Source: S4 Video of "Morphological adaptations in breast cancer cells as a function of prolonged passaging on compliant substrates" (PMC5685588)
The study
The authors grow two human breast cancer cell lines, MDA-MB-231 and MCF-7, on collagen-coated polyacrylamide gels of different stiffness or on rigid tissue culture plastic. They ask whether the surface on which cells were previously kept matters for how they behave on a given substrate, measuring attachment, proliferation, shape and spreading.

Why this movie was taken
It is one of a set of live recordings started just after seeding. Here MDA-MB-231 cells routinely kept on plastic were harvested with no prior culture on gel and seeded onto a soft (about 1 kPa) collagen-coated gel. Single panel, transmitted light, no fluorescent marker; the methods say brightfield, 20X objective, though cells appear bright on a dark background. The original acquisition was one image every 15 s for 5 h; the movie has only 43 frames, so it is probably subsampled, and its frame interval is not stated. No clock, label or scale bar is visible in the frames seen.

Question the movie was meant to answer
What do the position, outline and area of these cells do during the first hours on the soft gel?

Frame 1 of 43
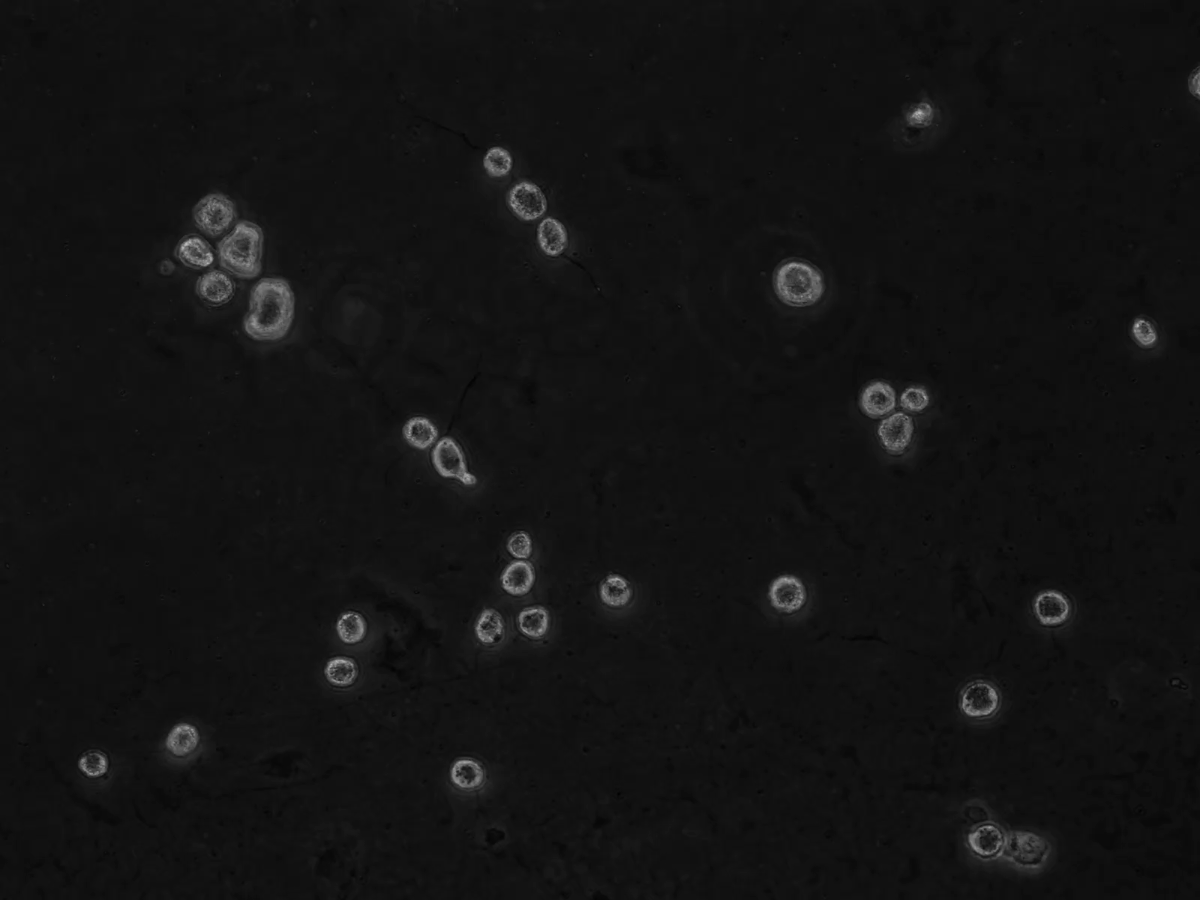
MDA-MB-231 cells are mesenchymal-like, invasive breast cancer cells that, once detached, round up under cortical actomyosin tension. On landing, integrins such as α2β1 bind collagen and recruit talin and other adaptors, and actin polymerisation then pushes the membrane outward. Whether a cell goes on to flatten depends partly on resistance: in other work, rigid surfaces let myosin-loaded adhesions mature, whereas a gel of about 1 kPa yields, so adhesions stay small and cells often stay rounded. These cells come straight from plastic, so the movie asks whether they spread, crawl or stay compact when the support suddenly becomes soft, a baseline for testing whether past stiffness matters.

For now the population is in the early, unspread state: nearly all cells are compact and round with smooth, bright rims, a sign of tall bodies, and none shows a broad lamella. Some sit singly and others touch in pairs or small groups, which could reflect incomplete dissociation or chance settling as much as adhesion. One paired cell is already polarised, pear-shaped with a knob at one end, probably a bleb or early protrusion. A large kidney-shaped cell also departs from round. A pale, poorly defined body beside a cell near the lower edge may be a damaged cell. Attachment itself cannot be judged from one frame.

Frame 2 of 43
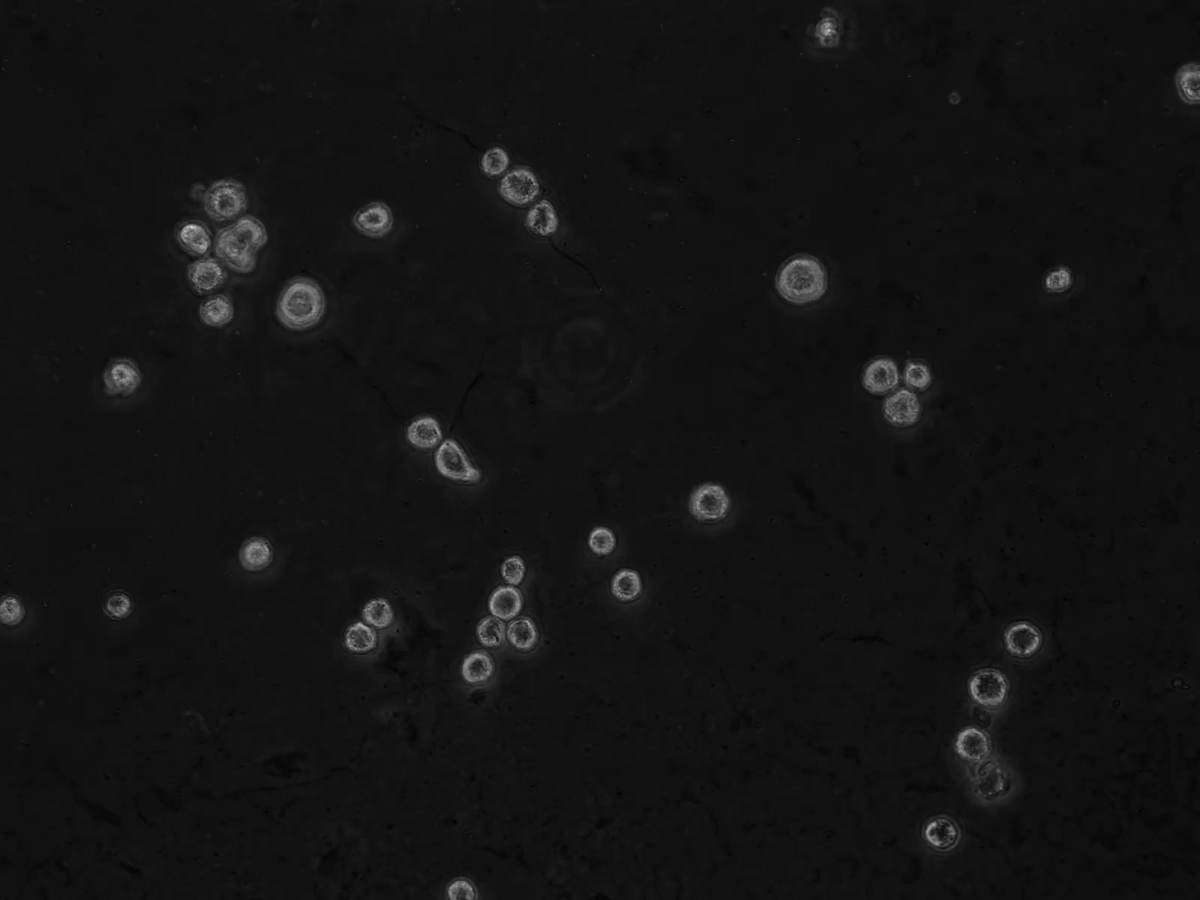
Most cells are still not firmly held by the collagen: round cells shift in different directions while the dark lines in the gel stay put, so this is not a stage shift. The moves are large and the bodies stay compact, with no visible leading edge, which fits loosely bound cells rolling or drifting in residual fluid flow better than crawling. Extra cells have entered or settled, and some now sit in clusters, so chance encounters probably add to the grouping.

The central pair has barely moved, suggesting early integrin-collagen anchorage. Its pear-shaped member keeps its projection, but the knob has widened into a tapered tip and the body has become more angular, which favours a sustained, perhaps actin-supported protrusion over a brief bleb. The large kidney-shaped cell, if it is the same one, has rounded up, so its earlier shape was probably not the start of spreading. No cell has flattened yet.

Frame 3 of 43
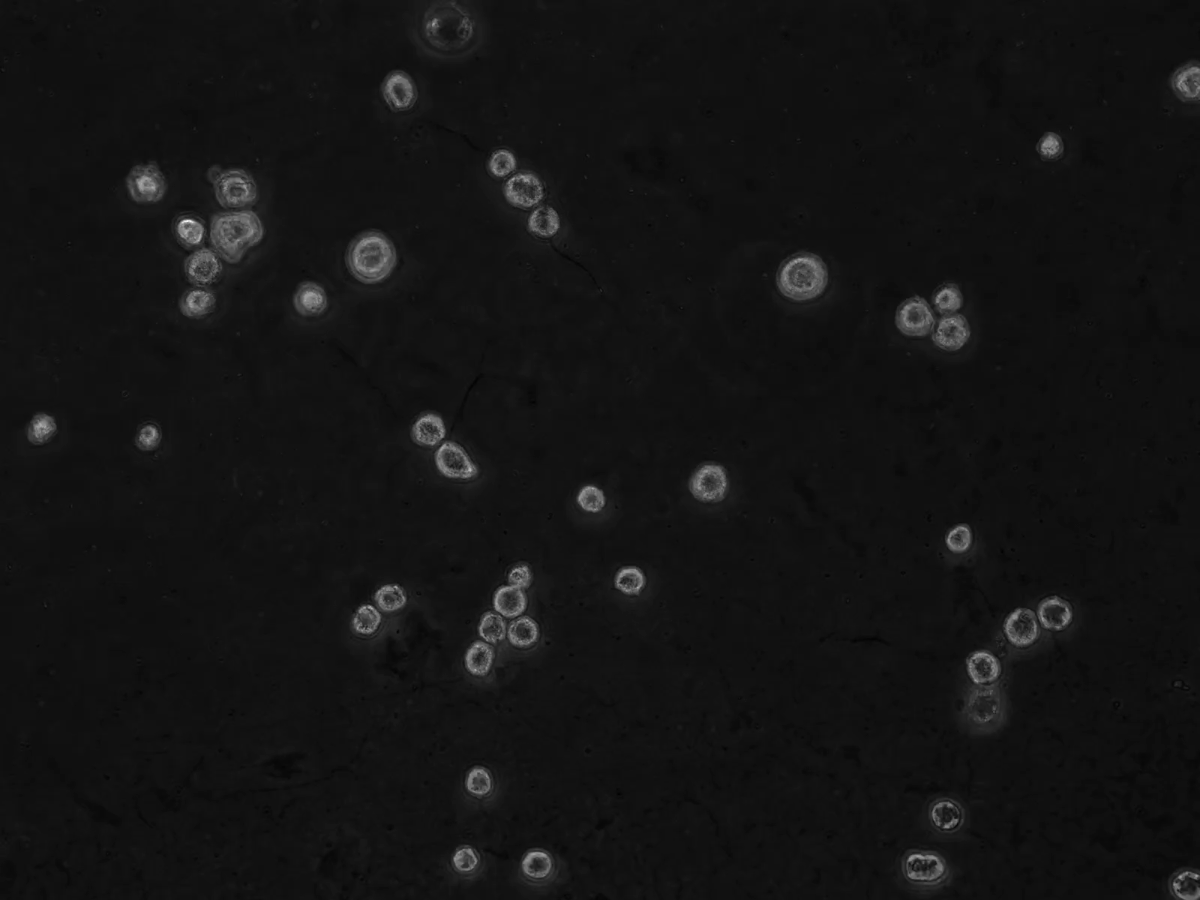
The population is dividing into cells the collagen already holds and cells still riding the fluid. The central pair, the chain of three and the group of five barely move, and the large solitary cell stays put, consistent with early integrin anchorage. By contrast, a rounded triplet travels about two cell diameters as one unit, turning slightly, so its cells hold to each other better than to the gel. The chain containing the pale, probably damaged body shifts in broadly the same direction. The formerly kidney-shaped cell, still round, is also carried more than one of its own diameters away from the left-hand group. This drift of compact bodies without leading edges strengthens the case for flow over crawling. Faint, out-of-focus rings in the previous frame, now gone from that spot, were probably a cell still suspended.

Anchorage has not produced spreading: the pear-shaped cell's tip has shortened, weakening the idea of a sustained protrusion. The large indented cell in the left-hand group, a member since the start, changes outline without flattening, so cortical shape change can proceed without spreading.

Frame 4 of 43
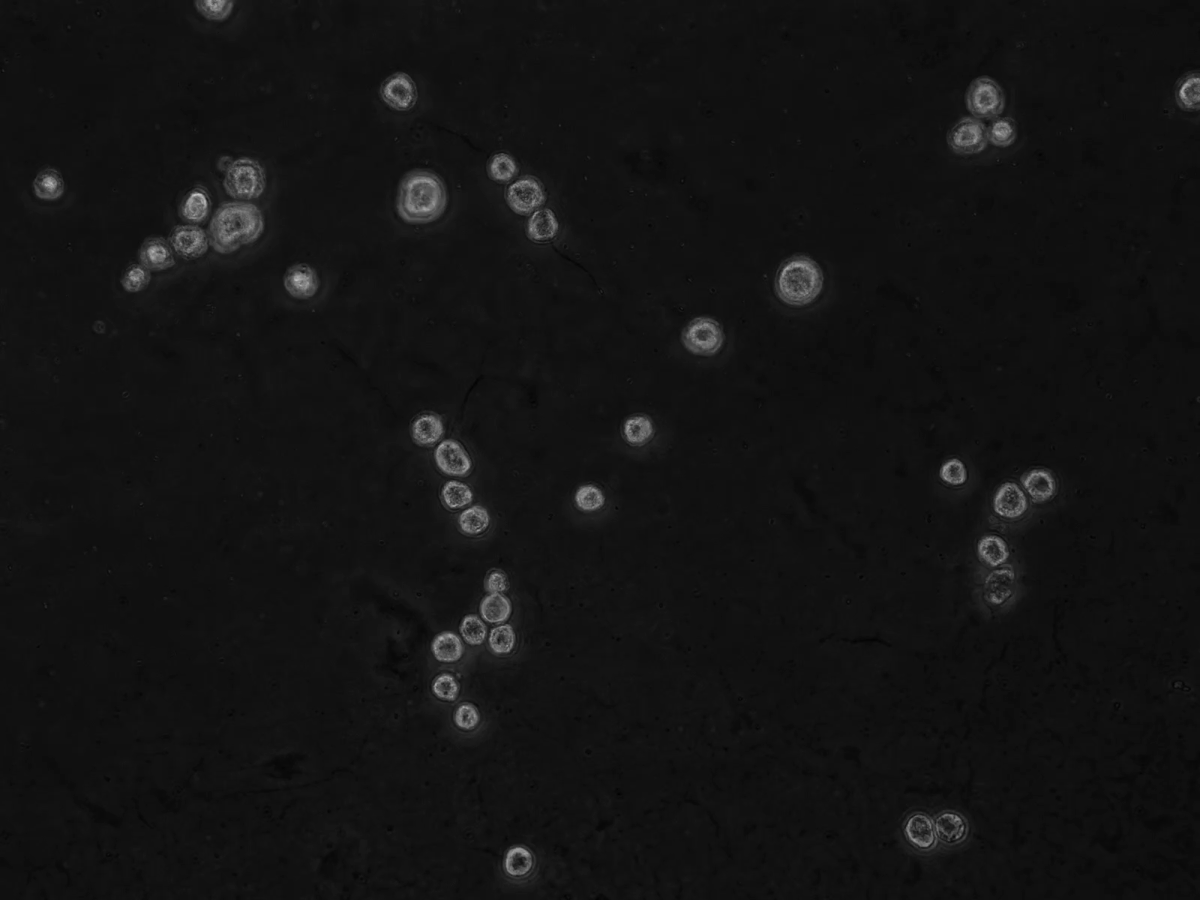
Weakly held cells are still being carried across the collagen, and some are now collecting against anchored ones. Two round cells have joined the nearly fixed central pair to make a chain of four, and the group of five has gained two neighbours on its lower side. Their origins are uncertain given the large jumps. The triplet and the chain with the pale body both travel largely in the same direction, the triplet turning but staying together, which again favours flow. Contacts clearly resist this transport. MDA-MB-231 cells are known to lack E-cadherin, so other adhesion molecules or sticky debris may hold them.

The pear-shaped cell has lost its tip and become a smooth oval, so cortical tension has probably overcome that protrusion. The large solitary cell that stayed put remains round, so holding position is not yet leading to spreading. The pale body now looks smaller and sharper, so it may have been an out-of-focus cell rather than a damaged one, as I suggested earlier.

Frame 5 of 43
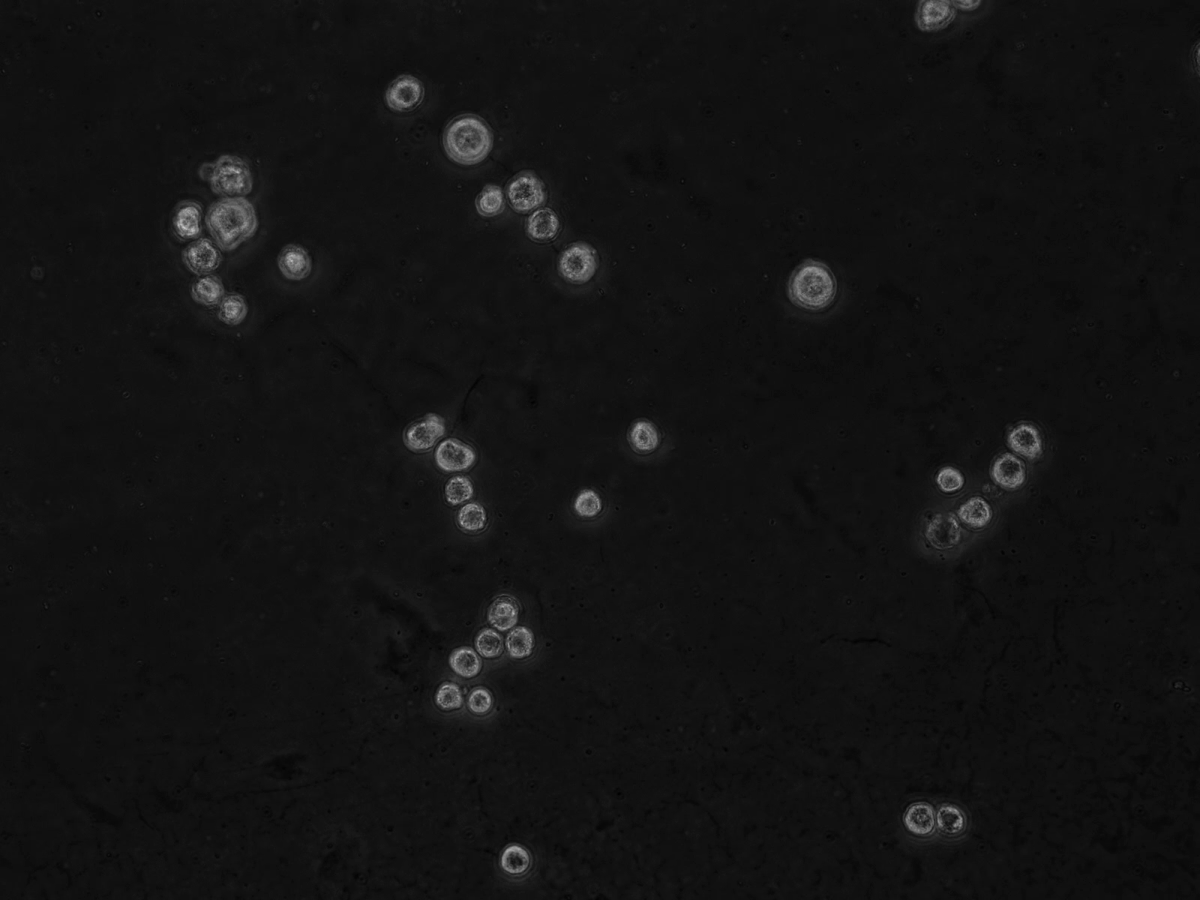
Contacts between the cells are acting as flexible tethers, while collagen holds some members in place. In the left-hand group, the two largest cells shift little, but the tail of smaller cells swings from beneath one side to the other without breaking. In the chain of three, two cells stay put while the end cell pivots around its neighbour, and a larger cell settles at the other end. The right-hand chain also swings. Loosely attached bodies hinging on held ones in residual flow explain this better than crawling.

The central chain of four is nearly fixed, so anchorage there persists. Its upper cell has elongated and grown a rounded knob, and the oval cell beside it now has a blunt corner; both could be blebs or early protrusions, and neither is a flat lamella. One large round cell moved about one and a half of its own diameters, probably carried, so size does not ensure anchorage. The pale body is blurred and granular again, so damage is still possible, contrary to my last leaning.

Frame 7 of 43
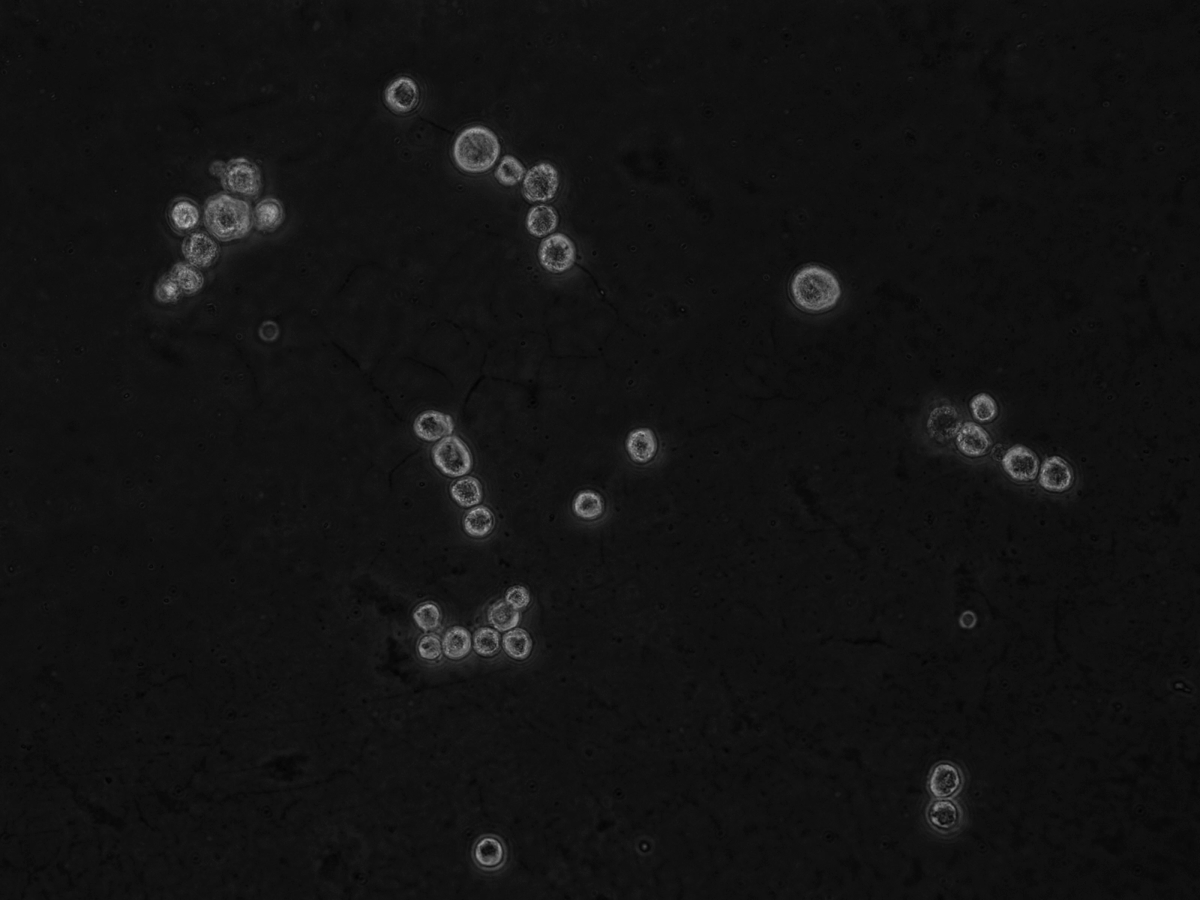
Cell-cell contacts now join neighbouring groups faster than the collagen immobilises them. Beside the large carried cell, which now barely shifts, the small end cell of the upper chain swings round to bridge it, making a row of five. A loose cell docks on the left-hand group while that group's tail swings again, and the lower pair turns about a quarter circle. These hinging, compact bodies still fit passive motion on weak anchorage. The lower cluster shows its small end cell again: it had ridden up over its neighbour and has now slid off, leaving seven cells as before, so no division is needed to explain it.

The central chain remains the best-anchored group, yet its upper cell's knob shrinks, favouring a bleb, and nothing has flattened. More dark lines show near it and the upper row, but fine texture sharpens across the whole gel at the same time, so a focus change explains them better than cells creasing the collagen. The pale body stays granular and rimless while moving with its chain, so damage looks likelier.

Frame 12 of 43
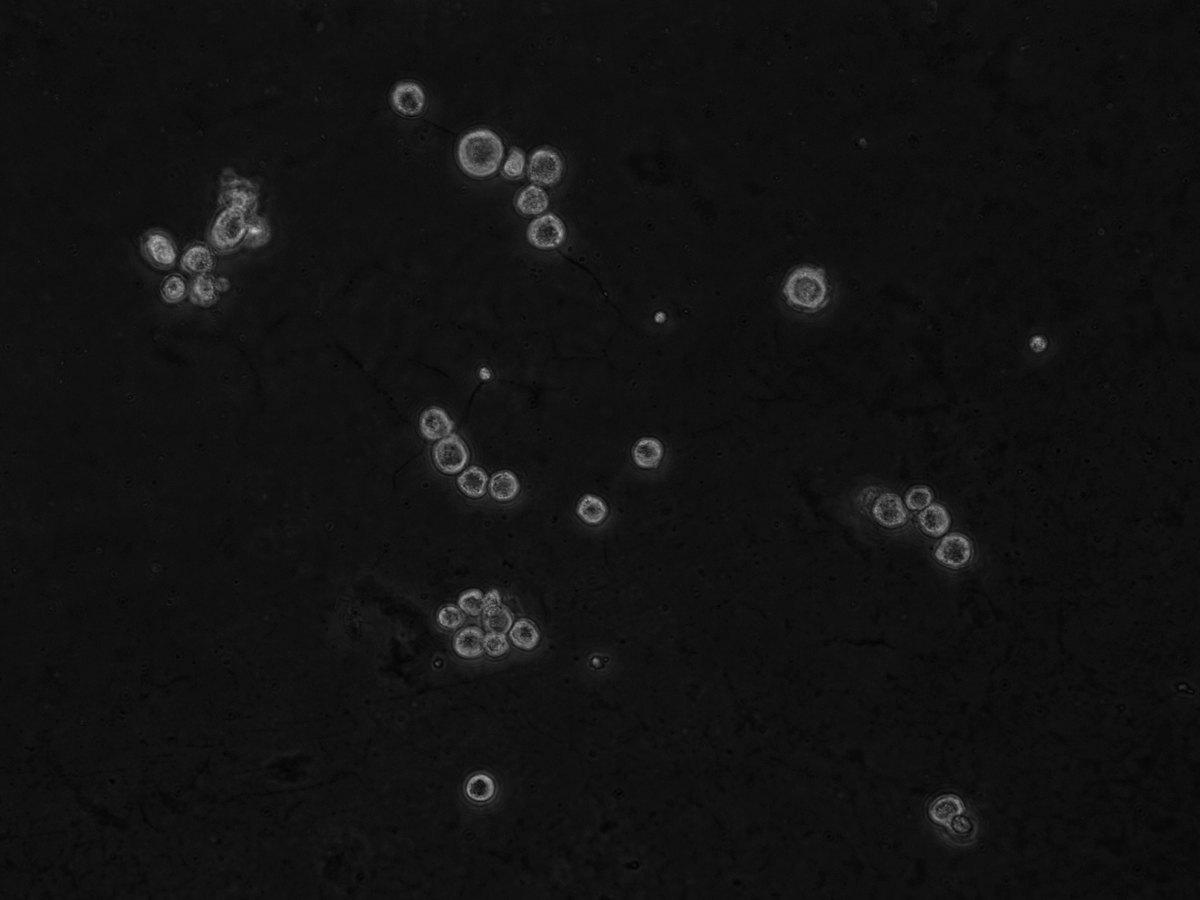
Cell-cell contacts are now drawing loose strings of cells into compact clumps, while the collagen still holds only some members. The lower cluster closes from an open U into a tight patch of seven without gaining cells, and the upper row folds slightly as its free end moves toward the rest. Adhesive contacts gaining area could drive this, helped by small bleb movements. In other work, this line aggregates without E-cadherin through CD44 binding CD44 on neighbouring cells (PMC9949249), a possible basis here that this movie cannot report.

In the central chain, the upper two cells stay anchored while the lower two swing outward and hinge it into an L. The right-hand chain travels and rotates as a unit with its pale body trailing, so its grip remains weak. Below the lower cluster, a lone round cell slides more than one diameter after frame 10 without changing shape, so it too was only resting or lightly held.

Cortical activity rises in places: the large solitary cell briefly becomes lumpy, then rounds up with a thin fringe, and the left-hand group's top cell is ragged with bleb-like lobes while its largest cell has lengthened. None has a broad lamella.

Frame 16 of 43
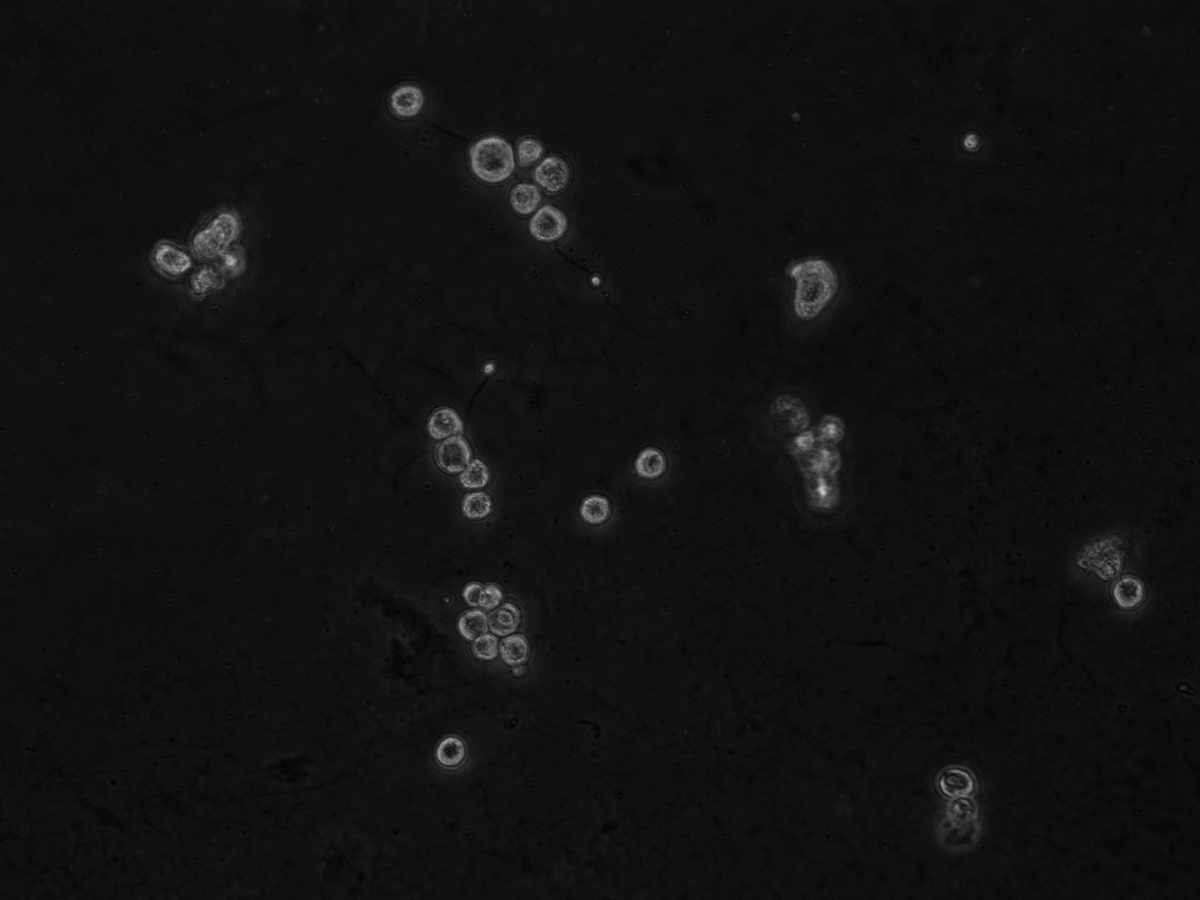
The large solitary cell has broken its round symmetry while staying near its place. It narrows into a pear, becomes oval, then bends into a kidney shape with a blunt upper corner, and it does not regain a sphere. Its long axis grows to about a quarter more than its earlier diameter. Local cortical contraction and protrusion, with the body loosely held to collagen, probably drive this; because the frame interval is unknown, repeated blebs cannot be told from one lasting protrusion. From frame 13 the body begins to shift slightly toward its broad, lobed end, with the narrow end behind. The outline keeps changing and its rim stays bright, so this is shape-shifting rather than flattening into a lamella.

Elsewhere contacts still outcompete the gel. The left-hand group packs into a tight clump with overlapping cells, and the upper row folds further. The central chain's lower cells swing back, opening the earlier L while the upper two hold, so that hinge is passive. The right-hand chain, if correctly followed, jumps several cell diameters and piles into a blurred clump, suggesting it has partly lifted off the collagen. A round cell with a ragged, possibly damaged partner arrives, while two nearby single cells hardly move, so some lone cells are probably anchored yet unspread.

